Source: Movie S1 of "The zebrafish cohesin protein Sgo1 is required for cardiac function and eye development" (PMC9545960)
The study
The authors made a zebrafish sgo1 mutant line with CRISPR/Cas9 (a 17 bp deletion in exon 5) and compare wild-type, heterozygous and homozygous siblings. In people, a homozygous missense mutation in SGO1 is linked to a disorder of heart and gut rhythm.

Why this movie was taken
It is the wild-type (sgo1+/+) member of a set of three heart recordings, one per genotype, at 5 days post-fertilization. Larvae were kept in PTU to prevent pigmentation, embedded in 0.3% agarose with the anaesthetic MS-222, and filmed at 28°C on a high-speed inverted light microscope. It is single-panel grey brightfield with no fluorescent marker. Recording was at 150 frames per second; the movie is played in slow motion, and many frames in the file are repeats. No clock, labels or scale bar are visible. The file is numbered s002, but its caption says Movie S1. In such recordings the authors measured heart rate and fitted ellipses to the ventricle at end-diastole and end-systole.

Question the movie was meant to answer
How does the heart of a wild-type larva beat at 5 days, in rhythm and in chamber size through the cycle, as a reference for its siblings?

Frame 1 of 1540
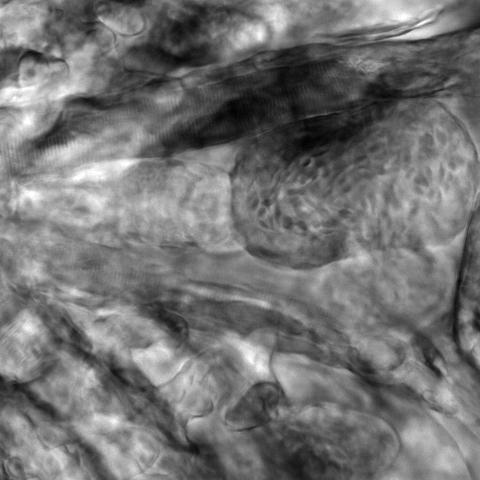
This is the two-chambered heart of a 5-day zebrafish larva, seen between bands of skeletal muscle whose sarcomere striations are visible. The large chamber packed with oval red cells is most likely the ventricle. It narrows headward onto a paler tube, probably the bulbus arteriosus, and the pale rounded compartment beside its rear half is probably the atrium, though their boundary is unclear in this plane.

In zebrafish of this age, pacemaker cells at the venous inlet trigger the atrium. The impulse slows at the atrioventricular canal, so the atrium finishes filling the ventricle before the ventricle contracts and ejects blood into the elastic bulbus, while valves limit backflow. Because human SGO1 mutation disturbs heart rhythm, this wild-type larva supplies the reference for beat regularity and for ventricular size at full relaxation and full contraction.

The ventricle now looks relaxed and well filled: its outline is broad and rounded, and individual red cells are spread through a wide lumen. Its muscular wall shows as a darker rim, thickest near the outflow end. This fits late diastole, but one frame cannot show whether filling is complete or contraction has begun, and rhythm cannot yet be judged.

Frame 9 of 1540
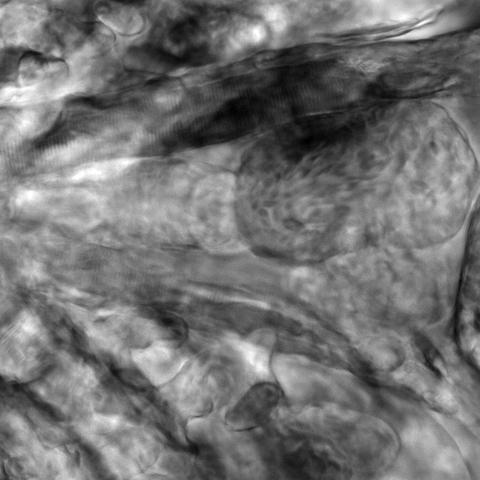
The ventricle is probably entering systole. Its wall has started to draw in at the outflow end, which pulls back slightly from the head, and along the side facing the presumed atrium, while the rear wall stays almost in place. The step is small, so ejection is just beginning. The crisp oval red cells blur into curved streaks around the outflow half, showing that blood is moving quickly, though these frames do not settle its net direction. The near end of the bulbus follows the retreating ventricle, and its own swelling is not clear.

The presumed atrium looks fuller, spreading forward beneath the ventricle with mottled, blood-like contents. Opposite changes in the two chambers fit atrial relaxation and refilling as the ventricle activates, which is what atrioventricular delay would produce. Beneath this, calcium entering ventricular cardiomyocytes would be engaging their sarcomeres. Tissue sliding through the focal plane could mimic part of the atrial change, and the chamber boundary remains uncertain.

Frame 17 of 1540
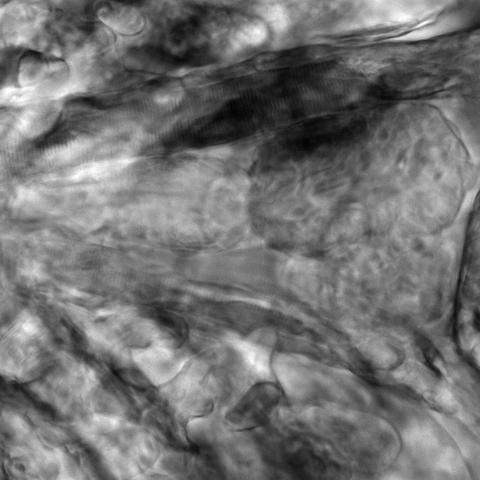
The ventricle is now clearly in systole, with contraction involving the whole chamber. The outflow end has drawn further back from the head, and the rear wall, which had barely moved before, has now pulled inward, leaving a clearer gap inside what is probably the pericardial lining. The chamber has shortened by about an eighth along its long axis. The outflow end visibly moved first, but this does not show where electrical activation began, since load and attachments also shape wall movement.

The bulbus swells as the ventricle shortens. Its inner walls part abruptly soon after the outflow end starts to move, turning a narrow slit into a wide channel with fine lengthwise streaks. Stretching by the retreating ventricle should not widen it, so the bulbus is almost certainly taking in ejected blood, which supports its identity and a headward flow. In fish generally, the bulbus is an elastic reservoir that protects the gill capillaries from pressure pulses [PMC8596013].

The presumed atrium now shows many distinct blood cells beside the shrinking ventricle, strengthening the case for atrial refilling. Venous return probably supplies it, perhaps helped by the ventricle drawing away. A dark oblique band inside the ventricle may be a thickening wall fold or valve tissue.

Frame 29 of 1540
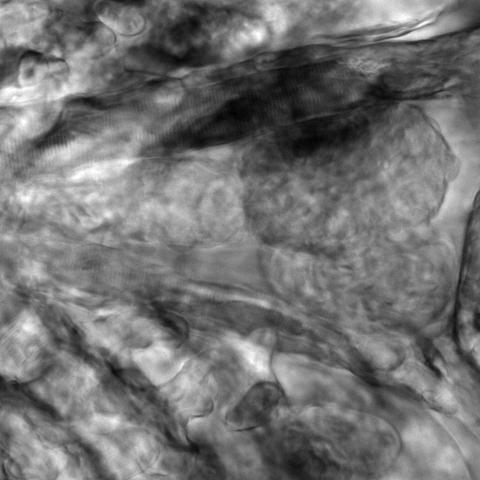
The ventricle is now in late systole and nearly emptied in this plane. Its rear wall keeps drawing inward, flattens into facets and widens the fluid-filled pericardial gap, while the outflow end stops retreating and shifts slightly back toward the head. The chamber ends about a sixth shorter than when full. In the last part of this step its length barely changes while both ends move headward, so the whole ventricle is probably sliding, although early relaxation near the outflow remains possible. A small rounded bump on the rear wall stands out as the wall retracts, probably an epicardial cell.

The ventricular lumen loses its streaked red cells and turns finely mottled, as expected if most of the blood has left and the thickened, trabeculated wall fills more of the view.

The bulbus has passed its widest point and is narrowing. Its inner walls drift back together, and cell-sized shapes become distinct as flow probably slows. Sudden swelling followed by gradual narrowing is what elastic recoil would produce, passing stored blood onward as ventricular ejection weakens.

The presumed atrium advances headward and gains a rounder rear border, so it continues to fill as the ventricle empties.

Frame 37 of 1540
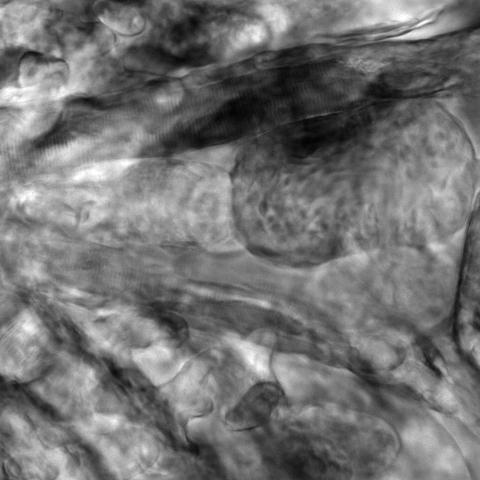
The atrium is now contracting and filling the relaxed ventricle, so the heart has passed from systole into ventricular diastole. The ventricle's two ends move apart together, the rear wall about twice as far as the outflow end, nearly closing the pericardial gap. The chamber lengthens by nearly a fifth. Its ends begin to part a few frames before the atrium's front border pulls back, so ventricular relaxation probably starts the reopening. Red cells return to the ventricle in quantity only as the atrium shrinks and separates cleanly from it. Near the height of this exchange, folded outlines flank a broad opening in the ventricle's rear half, probably the atrioventricular canal or valve, though leaflets are not resolved.

In ventricular cardiomyocytes, calcium removal has probably released the sarcomeres, so the thin wall yields to atrial pressure. In adult zebrafish most ventricular filling occurs during atrial contraction [PMC5278526], and the pairing of shrinkage and expansion here agrees. These reciprocal volumes strengthen the chamber identities and argue against mere sliding through focus.

The bulbus keeps narrowing until its lumen is almost a slit. It opened suddenly but has closed over most of the beat, so elastic recoil probably keeps draining it after ventricular ejection has ended.

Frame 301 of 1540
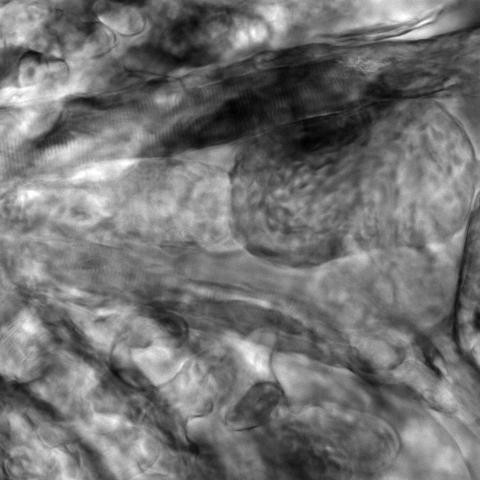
The heart is in steady state. After seven more beats, evenly spaced at about 38 file frames, it returns to almost the same phase, with the atrium emptied and the ventricle relaxed and refilled to nearly the same length, so there is no sign of progressive dilation or weakening. The latest beat keeps the earlier order and shortens the ventricle by about a sixth. This fits stable pacemaking and atrioventricular conduction, although very small timing differences would be hidden and repeated frames prevent a direct heart rate.

Ventricular contraction is gradual, but lengthening takes little more than half as long. The ventricle's ends start to part while the atrium is still packed, its front border still extended. Then the atrium shrinks, the rear wall springs out and red cells smear into curved streaks around the atrioventricular junction. Relaxation thus seems to begin the reopening, with atrial contraction probably driving most of the filling.

Late in systole, the outflow end again moves headward while the rear wall draws in and length barely changes, favouring whole-chamber sliding over early outflow relaxation. The rear-wall bump returns in the same place, consistent with an attached epicardial cell.

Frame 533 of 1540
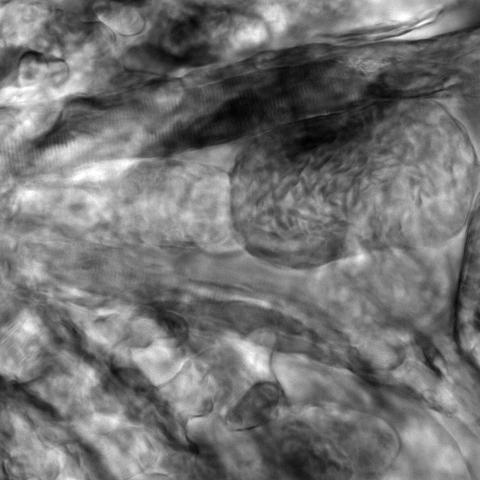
The heart keeps its working state: after six more beats, both chambers return to nearly the same size and the ventricle again shortens by about a sixth each time. This supports preserved contractility and one-to-one atrioventricular coupling.

These beats clarify the handover. As the ventricle starts to lengthen, upright fine lines appear just inside it at the atrioventricular junction, while the atrium is still packed and extended. They return in much the same place in most of these beats, so they are probably folds of canal or valve tissue drawn open rather than passing red cells alone. The atrium then shrinks as the ventricle springs out, and rounded folds stand beside the inflow. The ventricle stays full briefly, with little further wall movement, while its red cells keep swirling. That plateau, about a quarter of the beat, fits slowed conduction at the atrioventricular canal, probably giving filling time to finish before calcium rises in ventricular cardiomyocytes.

The bulbus widens suddenly with each ejection and narrows slowly through the rest of the beat, as an elastic reservoir would. The cell-sized patches that remain in it while the ventricle is relaxed may belong partly to its wall.

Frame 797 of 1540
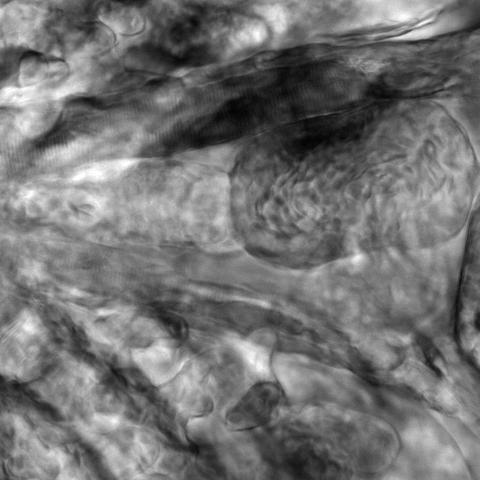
The wild-type heart has held its working state over several more beats. The ventricle refills to essentially the same outline and again shortens by roughly a sixth, with the atrium emptying as it expands. There is no visible sign of fatigue, dilation or a dropped handover in the beat followed here, although fine rhythm cannot be judged from sampled beats.

This beat also bears on valve function. While the ventricle contracts, distinct blood cells collect in the atrium along the atrioventricular border, and no streak is seen crossing back from the ventricle. The atrium is therefore probably filling from the veins behind a closed valve, though the leaflets are not resolved and a small leak could be missed.

Once the ventricle is full, its red cells lie in concentric arcs in the outflow half and an arching band toward the rear wall. Atrial inflow probably leaves blood circulating through the chamber during the short pause before ventricular cardiomyocytes are activated again.

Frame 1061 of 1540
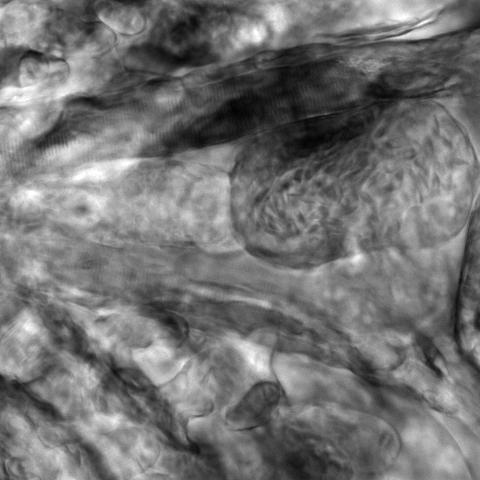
The wild-type heart is still in the same working state, and this interval adds evidence for a steady rhythm. The ventricle is again relaxed and full, at the same spacing that separated the last two matching states. Seven similar beats fit that spacing, with no drift or pause, although repeated frames still hide true timing.

In the beat followed here, the ventricle shortens by about a sixth. Its side facing the atrium also draws inward, and almost all the moving red cells leave its visible lumen, so cardiomyocytes probably eject a much larger share of the volume than length alone suggests.

Late in ventricular systole, blood in the packed atrium streaks first in its rear part, then at the atrioventricular junction. This order could reflect atrial contraction spreading from a venous pacemaker, but late venous inflow could produce the first streaks too. The ventricle then refills quickly and holds its size.

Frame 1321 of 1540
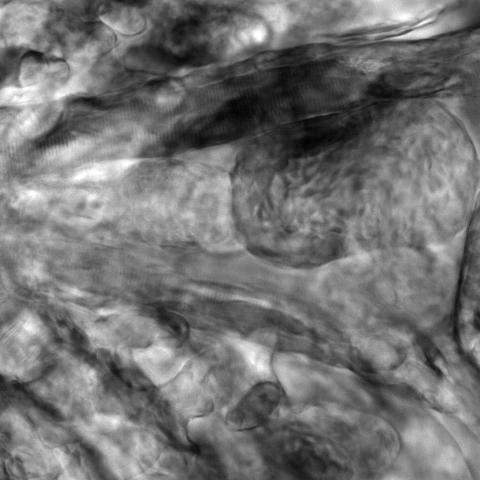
The wild-type heart keeps the same working state near the end of the recording. The ventricle refills to essentially its earlier length, shortens by about a sixth, and returns to the filled state after seven further evenly spaced beats. That supports regular pacemaking and preserved contractility, although repeated frames still hide very small timing differences.

This interval shows more of the inlet. As the atrium empties and the ventricle springs out, a rounded, folded outline appears at the head-side edge of the atrioventricular junction, facing a bright fold on the rear side. Both return at the same site in these beats, so they are probably valve or canal tissue framing the inflow rather than a swirl of blood. Once the ventricle is full, the outline gives way to a cluster of fine dark lines just inside the junction, which may be the same tissue closing, but separate leaflets are not resolved.

The dark oblique band inside the ventricle returns as it contracts, favouring a recurring wall or trabecular fold over passing blood. Lengthening again takes less time than contraction, consistent with an atrial push into relaxed cardiomyocytes.

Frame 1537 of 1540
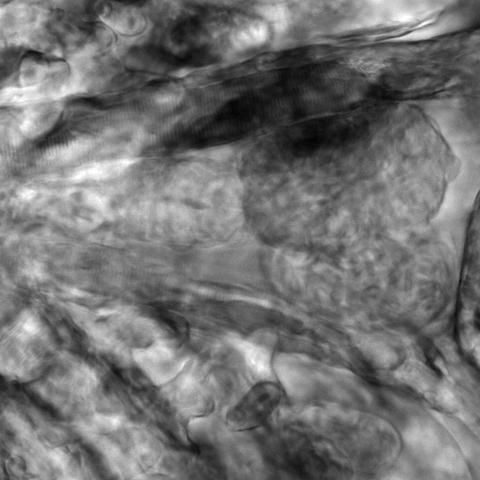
The wild-type heart ends the recording in late ventricular systole, with the ventricle near its smallest and the atrium packed with blood for the next handover. The ventricle is about a sixth shorter than in the earlier relaxed state, its rear wall is faceted with the attached bump showing again, and its atrium-facing side is drawn inward.

In this last beat, the ventricle lengthens over about ten frames, fastest as the atrium empties. It holds full briefly with crisp red cells, then contracts over nearly twice as long while the atrium refills. Blood now curls in the rear atrium although the atrium's front border has not retreated, so venous inflow explains the rear streaks noted earlier better than spreading contraction does.

Both chambers nearly recover their sizes from one beat earlier, supporting one-to-one coupling and preserved contractility. This beat spans about 38 file frames like those before it, so the recording ends with no sign of slowing.

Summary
The atrium pushes blood into a relaxing ventricle, which then ejects it headward into the elastic bulbus, while the atrium refills from the veins. Atrial activation followed by delay at the atrioventricular canal would produce this order, although electrical activity was not imaged.

The first beat starts with a filled ventricle (frame 1). Its outflow end begins to draw in by frame 9, the bulbus swells abruptly to its widest near frame 15, and the ventricle is smallest around frames 25 to 29. Its ends then begin to part, the atrium empties from about frame 33, and the ventricle is full by about frame 38. The filled state holds for about a quarter of the beat.

The recording holds about 41 beats of 37.7 file frames each. Frames 29 and 1537, 40 beats apart, show nearly the same contracted heart. Rhythm and contractility therefore persist, with no progressive dilation.

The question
The movie answers this well for one larva. The wild-type heart beats regularly: beat intervals vary by only about 0.3 to 0.4 of a file frame, near the limit of the sampling, with no pause, dropped beat or strong-weak alternation. The atrium, ventricle and bulbus each cycle once in every beat. The ventricle shortens by about 16% along its visible long axis every time, from the same full length to the same contracted length. It also narrows, and almost all moving red cells leave its visible lumen, so length alone understates ejection.

Absolute heart rate cannot be recovered safely because repeated frames obscure timing. If every file frame were a separate exposure at 150 per second, the rate would be near 240 per minute; repeats would make the true rate higher than that figure. Without a scale bar, chamber sizes are only relative. One larva cannot define the wild-type range or show any effect of sgo1 loss.

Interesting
First, the bulbus opens from a slit within a few frames of ejection starting, then narrows slowly until the next beat. I am confident of this asymmetry, which fits an elastic reservoir draining between ejections; in fish generally, the bulbus smooths flow to the gills in this way [PMC8596013]. Its pressure was not recorded. Tracking red-cell speed in the ventral aorta alongside bulbus width would test whether recoil keeps flow going.

Second, the ventricle regains about a third of its lost length before the atrium's front border retreats, but most red cells enter only as the atrium empties. Relaxation or elastic recoil may open the ventricle first, with atrial contraction supplying most of the filling, as in adult zebrafish [PMC5278526]. The order is clear; the cause is less so, because early lengthening may partly be a change of shape. Imaging calcium, wall motion and blood velocity together, then weakening the atrium selectively, would separate these.

Third, the atrium advances into space vacated by the contracting ventricle. Ventricular contraction may assist atrial filling within a confined pericardium. The coupled movement is clear, but suction is a guess. Venous flow could be compared before and after opening the pericardium.

Fourth, a rounded bump reappears at the same place on the contracted rear wall (frames 29 and 1537). It is attached and probably an epicardial cell, though a cardiomyocyte bulge is possible. An epicardial reporter such as tcf21, with a cardiomyocyte marker, would identify it, and siblings would show whether it is usual.

